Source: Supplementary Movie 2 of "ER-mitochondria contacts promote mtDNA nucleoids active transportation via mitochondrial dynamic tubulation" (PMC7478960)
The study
The authors use live-cell super-resolution imaging of cultured mammalian cells to ask how nucleoids, the packages of mitochondrial DNA, come to be distributed in the mitochondrial network. They focus on mitochondrial dynamic tubulation (MDT), a previously described activity in which thin tubules rapidly extend from and retract into mitochondria.

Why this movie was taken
It is part of the basic description of MDT and nucleoids in Cos-7 cells with no knockdown. Cells express TOM20-GFP (mitochondrial outer membrane; appears green) and TFAM-mCherry (nucleoids; appears magenta, whitish where it overlaps green). Imaging is by grazing incidence structured illumination microscopy in a single focal plane, stated as one image per second for up to 2 min. Five examples are shown side by side, each with its own clock (apparently min:s); the final clock readings differ, so the panels may not run in step. White arrowheads mark the tubulation process, yellow arrowheads nucleoid sites. Scale bars 2 µm according to the legend, though bar lengths differ between panels.

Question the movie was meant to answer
Where are the nucleoids, and do their positions change, while mitochondrial tubules form?

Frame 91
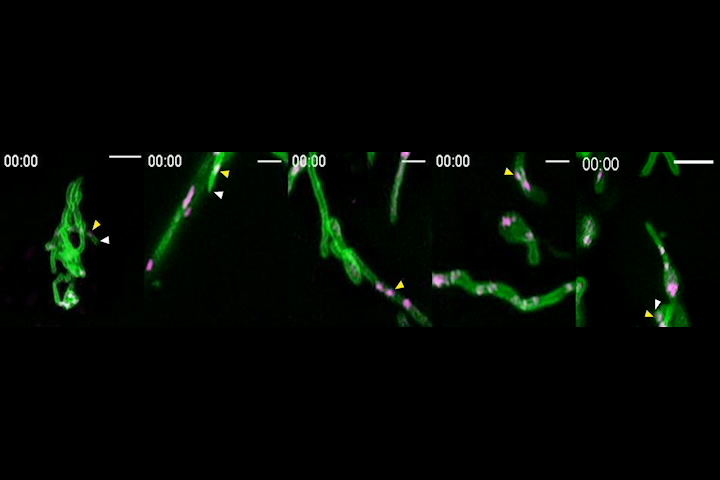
These Cos-7 mitochondria are double-membraned tubules carrying their own DNA, packed with TFAM into nucleoids that sit in the matrix, close to the inner membrane. TOM20-GFP outlines the outer membrane, so the wider tubules show as paired edges, while TFAM-mCherry marks the nucleoids as foci inside. From other work, kinesin motors such as KIF5B can pull thin tubules out of mitochondria along microtubules, and these may retract or fuse with neighbours. A nucleoid has no known motor of its own outside the organelle, so a membrane pulled into a tubule might carry it along, or the tubule might extend and leave it behind. The movie tests which happens.

At the start, nucleoids are already spaced along the mitochondria, as in the long tubule of the fourth example and the row of foci in the third. In the first, a short side projection stands off a compact network, with a nucleoid site marked near it. In the second and fifth, marked nucleoid sites lie close to the places where tubulation is indicated, whereas the third and fourth have only nucleoid sites marked so far. This proximity suggests, but cannot yet show, that nucleoids sit where tubules emerge; motion is needed, and tubules leaving the single focal plane could look retracted.

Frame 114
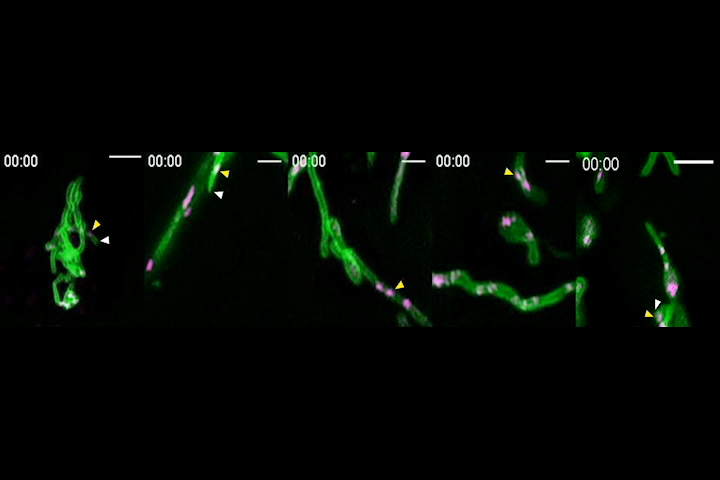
The mitochondria and their nucleoids show no change here, and all five clocks still read zero, so the movie is holding on its opening time point and no biological time has passed. The stillness therefore says nothing about whether nucleoids are anchored or tubules are paused. MDT is known from other work to move membrane within seconds, so even a short real interval could look different.

What this view does provide is the starting arrangement. In the second example, the marked mitochondrial tip lies beside a longer mitochondrion with TFAM signal of its own, so any later extension has to be followed from that tip to avoid crediting it with its neighbour's nucleoids. The marked nucleoid sits behind the tip rather than at its very end. If the tip advances, the spacing between the two will show whether the nucleoid travels with the membrane or stays behind.

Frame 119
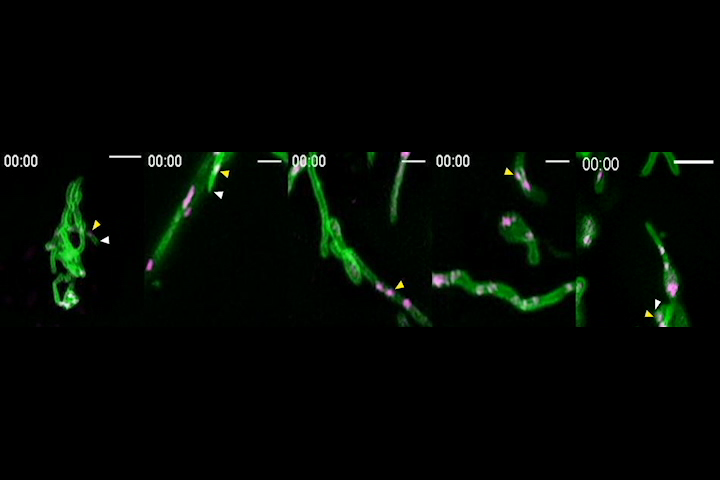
The mitochondria, their tubules and their nucleoids are unchanged, and all five clocks still read zero. This is the same held time point, so it says nothing about how stable nucleoid positions are.

The starting arrangement does show that nucleoids can occupy narrow parts of a mitochondrion as well as wide ones. In the fifth example, a tapering mitochondrion has strong TFAM signal in its swollen base and smaller foci along its thin extension, while the far tip has TOM20 but no obvious TFAM. In the fourth, the rounded mitochondrion has one nucleoid cluster in its body and a focus near the neck where a narrower arm leaves. Those foci could have been drawn in as the membrane was pulled out, or the narrow parts could have formed around nucleoids already there. A static view cannot separate these.

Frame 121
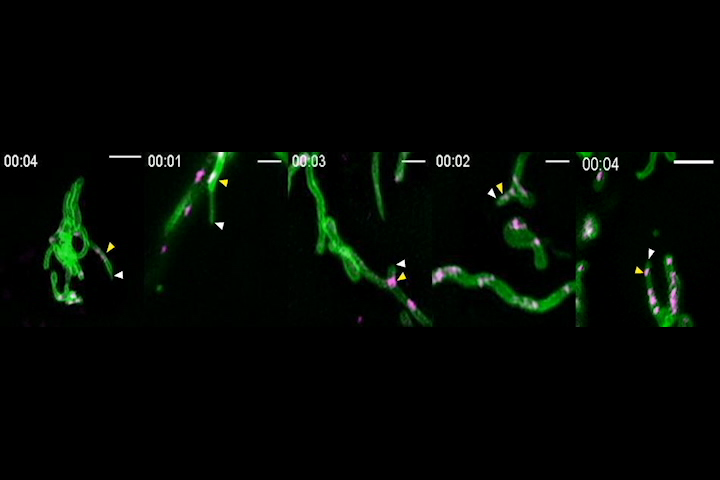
Mitochondria in all five examples have now put out tubules within 1 to 4 s, and each emerges beside or carries a marked nucleoid. That strengthens the proximity noted earlier, although these sites were selected for display. Speed and directed growth fit motor pulling along microtubules, neither of which is labelled.

The nucleoids respond differently. In the second example, a thin tubule shoots out a couple of micrometres while the TFAM signal stays near its base, so the tip has outrun the DNA. In the third, a short bud rises right at a nucleoid. In the first, the nucleoid has moved outward along the lengthening projection but trails its tip. In the fourth and fifth, foci already lie inside the new branches, just behind the tips, probably drawn in with the membrane.

The fourth example's rounded mitochondrion keeps its nucleoids in body and neck, so a nucleoid at a narrow neck does not by itself mean a tubule is emerging. The fifth's tapering mitochondrion has lost its thin end, through retraction or leaving the focal plane.

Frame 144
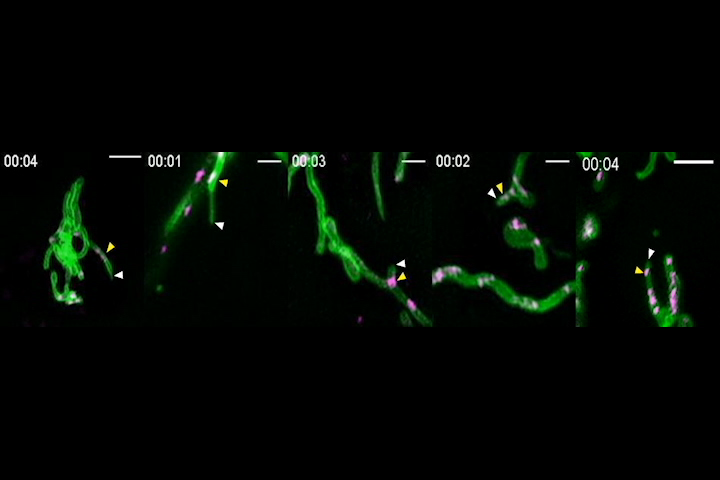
The mitochondria hold the same tubules and nucleoid positions, and the clocks have not advanced (the fifth also reads 00:04). This is a held time point, so it does not show that the tubules have paused or that the nucleoids are anchored.

The held view does show that the nucleoids' positions differ between tubules. In the second example, the tubule is a single thin TOM20 line with no obvious TFAM beyond its base. In the fifth, the branch carries a row of nucleoids, with the leading one just behind a TOM20-only tip and separated from the rest by a TFAM-poor stretch. That gap could mean the leading nucleoid was drawn ahead with the membrane, or that it was already spaced that way. Tubule width might influence whether a nucleoid enters, but this is a guess. TOM20 reports only the outer membrane, so how far inner membrane and matrix reach into the thin tubule is not visible.

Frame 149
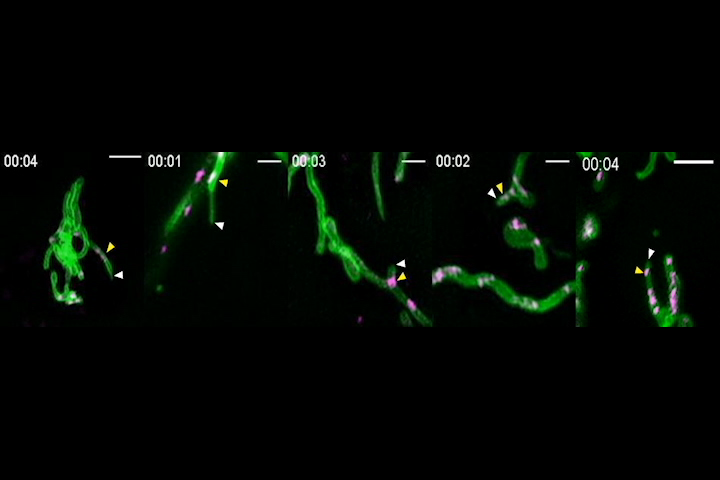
The mitochondria and nucleoids have not changed, and the clocks still read 00:04, 00:01, 00:03, 00:02 and 00:04. This is the same held time point, so it cannot show whether the new tubules will persist, retract or fuse, or whether their nucleoids will stay put.

The fifth example does contain a useful comparison. Beside the marked branch, an unmarked arm rises from the same base, with a nucleoid close to its tip and more TFAM signal packed along its length. It is probably the tapering mitochondrion of 00:00 after its thin end withdrew or left the focal plane: its outermost nucleoid then lay about 1.7 µm behind a TOM20-only tip and now lies about 0.3 µm from one. A nucleoid can therefore come to sit at a tip because the membrane ahead of it is lost, not only because a tubule pulled it there. The stronger test is whether a nucleoid and its tip move outward together, as they partly did in the first example. The dense TFAM in the unmarked arm is probably several nucleoids too close together to separate, so individual nucleoids cannot be counted there.

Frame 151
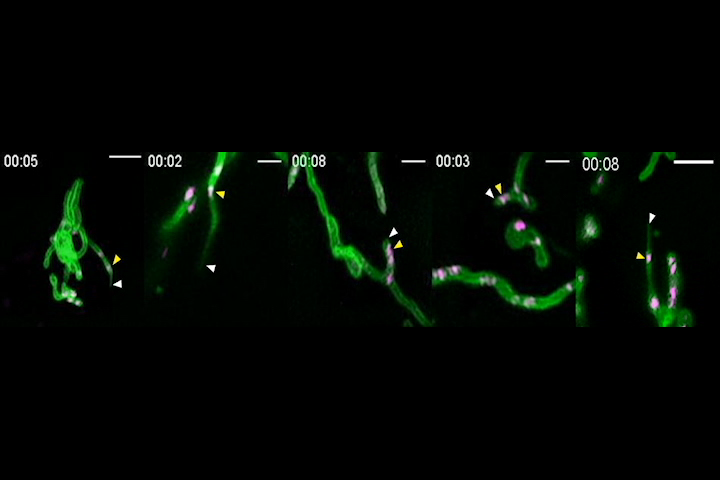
The mitochondria keep extending their tubules, and nucleoids follow to different degrees. In the first example, the nucleoid and tip advance together over 1 s, as expected if matrix is drawn along with membrane. In the third, over 5 s, the bud lengthens into a tubule with elongated TFAM signal behind its tip and a separate focus at its base. One nucleoid or cluster may have been divided, but the focus farther along the parent is gone, so it could have moved to the base.

In the fifth, the tip narrows and outruns its leading nucleoid, which moves outward less (about 0.7 against 1.9 µm), while the other TFAM signal lies near the base. That widening gap suggests the leading nucleoid really was separated from the others. In the second, the tip advances nearly 4 µm in 1 s, faster than kinesins usually walk, so tubule entering the focal plane may contribute. Its nucleoid moves about 1 µm, into the neck, a speed that motors could manage. The fourth barely changes. Nucleoid entry thus seems compatible with narrow tubules, but coupling to the tip is loose.

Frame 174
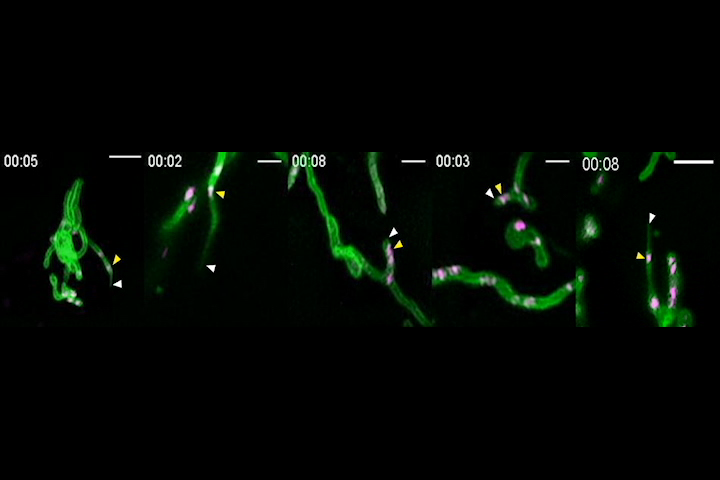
The mitochondria and nucleoids do not change, and the clocks still read 00:05, 00:02, 00:08, 00:03 and 00:08. This is a held time point, so it cannot show whether the tubules have stalled.

The held view does suggest where nucleoids stop following the membrane. In the first, second and fifth examples, the marked nucleoid lies close to where the mitochondrion narrows, with a thinner, dimmer TOM20 process beyond it and no obvious TFAM ahead. Nucleoids are roughly 100 nm across in other work, so the thinnest tubule may be too tight to admit one easily, or the nucleoid's own bulk may keep the membrane wider there. Both are guesses, since these widths approach the resolution limit and a process leaving the focal plane would also look thin and dim. The third example differs: TFAM reaches almost to the tip of a more even tubule, so nucleoids need not always trail far behind.

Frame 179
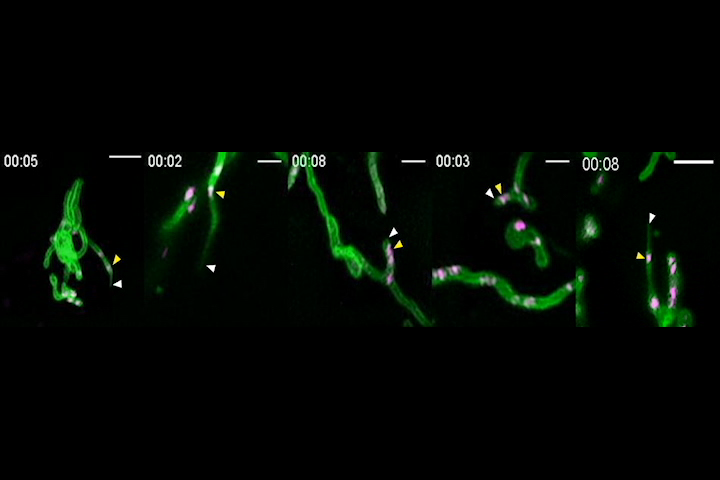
The mitochondria and nucleoids stay exactly as they were, with clocks still at 00:05, 00:02, 00:08, 00:03 and 00:08. No biological time has passed, so nothing new is learned about stalling, retraction or anchoring.

The fifth example does qualify my earlier guess that the thinnest tubule may be too tight for a nucleoid. Its leading nucleoid has a thin, TFAM-poor tubule behind it as well as the still thinner process ahead, so it sits within a narrow stretch rather than only at the mouth of one. Either the nucleoid was carried along while the membrane was wider and the tubule then thinned behind it as it stretched, or a narrow tubule can pass a nucleoid after all. Both are guesses. The large TFAM focus at the branch base remains behind, so only part of the local mtDNA has gone out with this tubule.

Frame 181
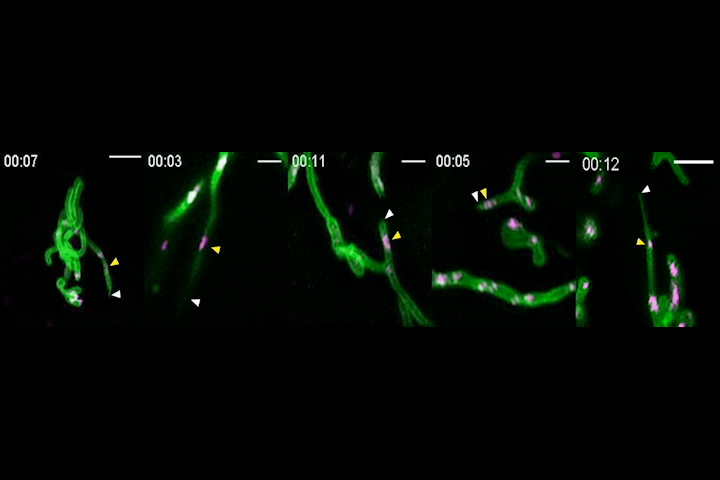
All five mitochondria extend further, and nucleoids can follow after a delay. In the second example, the marked nucleoid leaves the neck where it had lagged and appears nearly 5 µm along the tubule within 1 s, with stronger TOM20 reaching farther out behind it. If it is the same nucleoid, being left behind was temporary; the jump is very fast for motor-driven transport, so recoil of stretched membrane, flow of matrix or a focal-plane shift may contribute. It gains little on the leading edge, because the tubule continues faintly beyond its marked tip and has itself advanced about 4 µm.

In the fourth, nucleoid and tip advance together by over 1 µm in 2 s, a speed that fits kinesin pulling. In the third, both advance, the tip slightly more. In the fifth, the tip again outruns its leading nucleoid, but the membrane behind that nucleoid has thickened, which argues against my guess that the tubule was thinning there. In the first, only the tip clearly advances, showing how loose coupling remains.

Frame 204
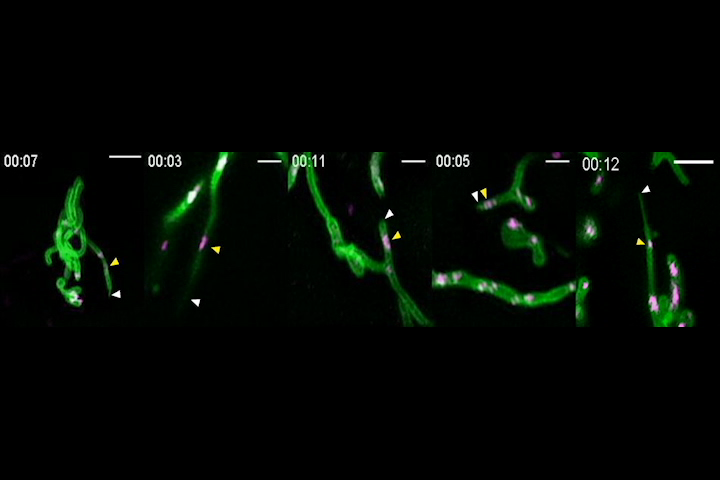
The mitochondria and nucleoids do not change, and the clocks hold at 00:07, 00:03, 00:11, 00:05 and 00:12, so this says nothing about whether tubules or nucleoids have paused.

The fifth example's held view does show the leading nucleoid sitting at a step in tubule width. Behind it, TOM20 forms a broader process with a hint of paired edges; ahead, it narrows to a single thin line without obvious TFAM. This nucleoid may therefore mark the front of the wider, matrix-filled part as it advances into a tubule that the tip pulled out first. In other work on Cos-7 cells, about a fifth of mitochondrial tubules had outer membrane drawn out without matrix [PMC10998583], so such a front is plausible. Alternatively, the nucleoid may itself hold the membrane open. Without a matrix or inner-membrane label, both remain guesses. The small TOM20-positive, TFAM-poor body beside the thin part is a separate fragment rather than a side bud: it has stood in nearly the same place since the start, and the tubule has grown past it. The large TFAM focus still at the base shows that matrix DNA does not all move out together.

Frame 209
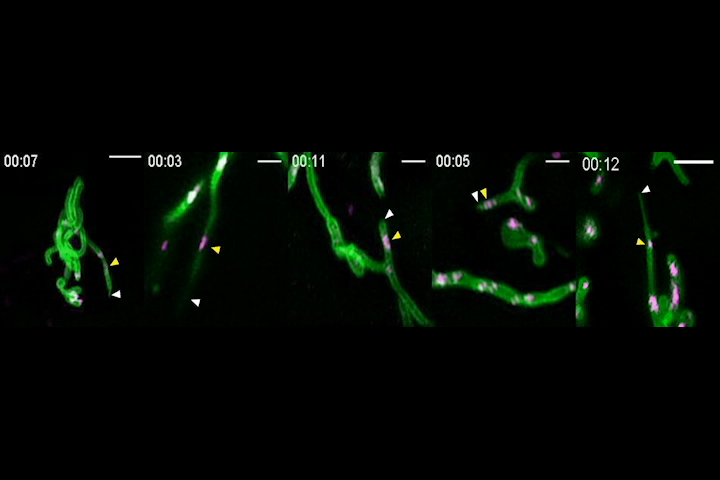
The mitochondria and nucleoids do not change, and the clocks still read 00:07, 00:03, 00:11, 00:05 and 00:12. No biological time has passed, so this cannot show whether tubules or nucleoids have paused.

The held view does add a caution about the second example's fast nucleoid jump. Beside the marked nucleoid lies another TFAM focus with very little TOM20 around it, and the third example has a similar isolated focus. The one in the second example sits in a faint TOM20 haze beyond the neighbouring mitochondrion, where that mitochondrion was sharp at 00:00, so it is probably inside a stretch that has moved out of focus; the third's is probably similar, since TFAM would not normally form such foci outside the organelle. TFAM can therefore be visible where its membrane hardly is. The marked nucleoid, itself in a dim stretch of tubule, might have come into view there rather than travelled nearly 5 µm in 1 s. Its alignment with the tubule supports its being inside, but not where it came from.

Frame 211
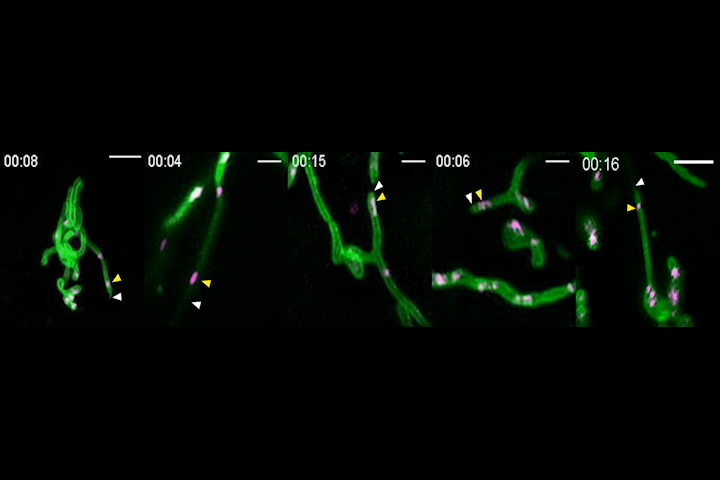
Nucleoids keep moving outward, sometimes faster than before, but only some gain on the membrane ahead. In the fifth example, the leading nucleoid moves about 2 µm in 4 s, its fastest stretch so far, and more than halves its distance to the marked tip. The tubule probably does not end there, however: a faint TOM20 process, absent at 00:12, continues from the marked tip for at least 1.7 µm and leaves the view. If it is the same tubule, its front has advanced as far as the nucleoid, and the catch-up is only apparent. In the first, the marked nucleoid moves about 1 µm outward while the tip barely advances, although its TFAM was faint and drawn out a second earlier.

Stronger membrane follows the fifth example's nucleoid, so matrix and inner membrane probably fill a tubule already pulled out; motors pulling near the nucleoid would also fit.

In the second, the nucleoid covers about 3 µm in 1 s, making real movement likelier than my focal-plane explanation for its earlier jump. A new TFAM focus at the neck could be another nucleoid entering. The tubule's faint front runs beyond the marked tip and out of view.

In the third, elongated TFAM closes slightly on the tip, which nears another mitochondrion without visibly fusing; the branch point shifts away from the base focus. The fourth's tip and nucleoid advance together.

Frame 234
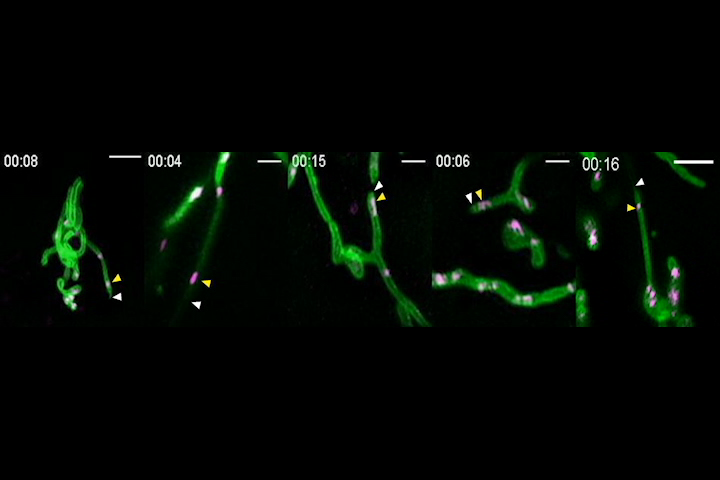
The mitochondria and nucleoids do not change, and the clocks hold at 00:08, 00:04, 00:15, 00:06 and 00:16. No biological time has passed, so this cannot show whether the nucleoids go on to reach the tips.

The held view does refine the fifth example. What I called one large TFAM focus at the branch base now resolves into at least three foci, so it is probably a cluster of nucleoids, lined up at the mouth of the tubule. Beyond them, the tubule is an even TOM20 process with no obvious TFAM until the leading nucleoid. One nucleoid, or a small group, has therefore gone far out while several neighbours stay where the membrane widens. If matrix flow alone carried nucleoids, those nearest the mouth might be expected to follow. Their staying suggests that the base nucleoids are held by inner membrane or cristae, or that the leading one is more tightly coupled to whatever pulls the tubule. Both are guesses.

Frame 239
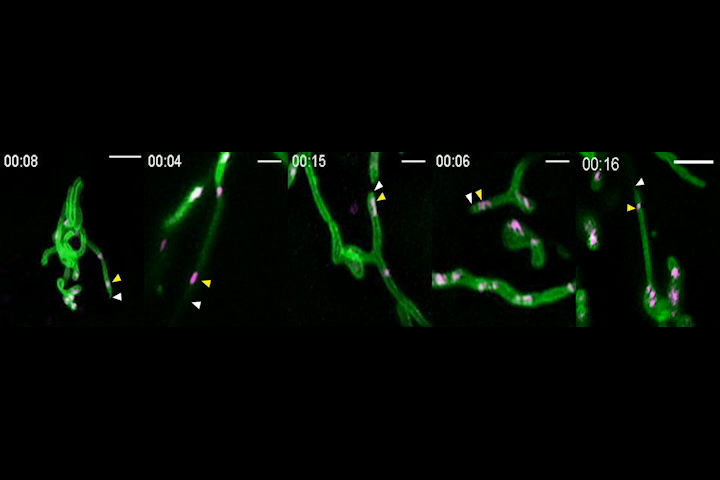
The mitochondria and nucleoids do not change, and the clocks still read 00:08, 00:04, 00:15, 00:06 and 00:16. No biological time has passed, so this cannot show whether the tubules have paused or the nucleoids are anchored.

The held view does show that a tubule can hold more than one nucleoid. In the first example, a second TFAM focus lies partway along the projection, well behind the marked one, and in the fourth the marked site near the tip looks like at least two closely spaced foci. The fifth differs, with one leading focus far ahead of the cluster still at its base. A single nucleoid coupled to the pulling machinery is therefore not enough to describe all these tubules. Probably nucleoids enter singly or in groups, depending on how many lie in the matrix drawn out and how firmly the inner membrane holds the others, but this is a guess.

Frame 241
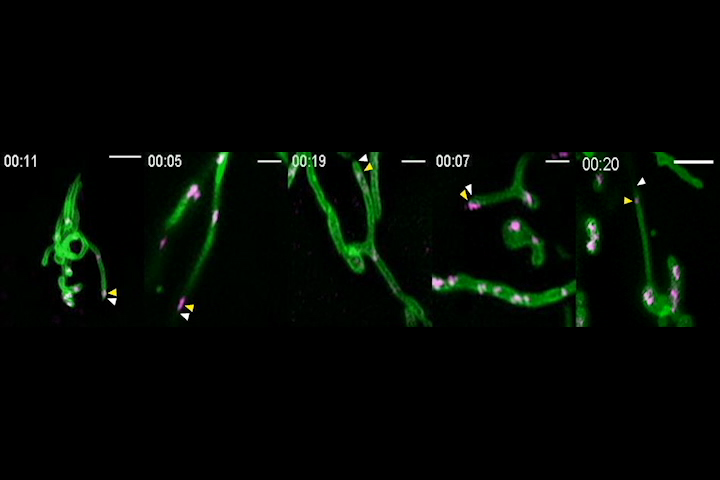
Nucleoids continue outward, and in two examples they close on a tip that has nearly stopped. In the first, the tubule hardly lengthens over 3 s while the marked nucleoid moves about 0.5 µm along it, halving its gap to the tip to about 0.4 µm. In the fourth, the nucleoid moves to the very end while the tip advances only a few tenths of a micrometre. Whatever moves this DNA therefore still acts after the membrane's leading edge slows, probably inflow of matrix and inner membrane, or pulling near the nucleoid itself.

In the fifth, the nucleoid creeps outward by about 0.3 µm and dims; a faint TOM20 process still runs beyond the marked tip and out of view, so whether the real tip has slowed cannot be seen. In the second, the nucleoid travels over 2 µm in 1 s to just behind the marked tip, while TOM20 strengthens along the tubule; a faint process may continue beyond it. The focus seen at the neck has also moved about 2 µm outward, supporting my guess that a second nucleoid was entering.

The third tubule has not slowed, gaining about 3 µm in 4 s. It did not fuse end to end with the mitochondrion it approached: the two now run side by side, that neighbour having extended the opposite way. Its elongated TFAM signal has spread into fainter patches, consistent with several nucleoids separating, or with partial defocus.

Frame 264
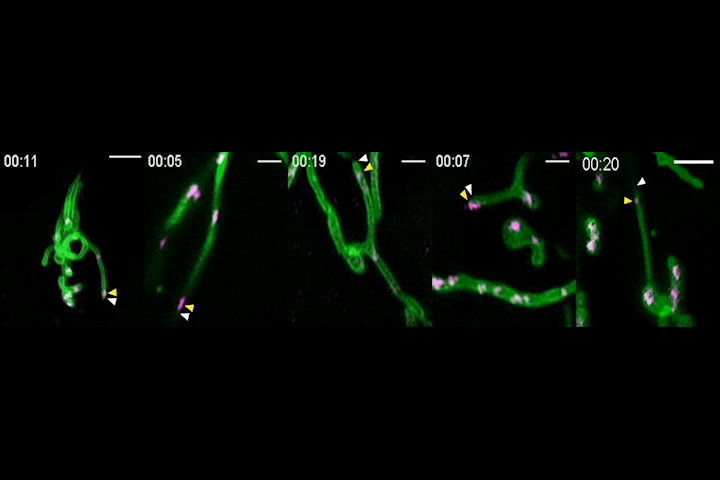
The mitochondria and nucleoids do not change, and the clocks hold at 00:11, 00:05, 00:19, 00:07 and 00:20. No biological time has passed, so this cannot show whether nucleoids that reached the tips will stay there.

The held view does show the fourth example splitting its nucleoids much as the fifth does: one TFAM cluster sits at the tubule tip and another in the parent mitochondrion's own short end, just past the branch point, with no obvious TFAM between them. Tubulation therefore separates some nucleoids from others by several micrometres here, which could help spread mtDNA if the tubule persists or fuses.

At the marked tips of the second and fourth tubules, TFAM has little TOM20 around it. The nucleoids are probably still enclosed, in membrane that is thin, sparse in TOM20 or slightly out of focus. If the two markers were recorded one after the other, fast movement could also offset them, so small tip-to-nucleoid gaps are uncertain, particularly in the second.

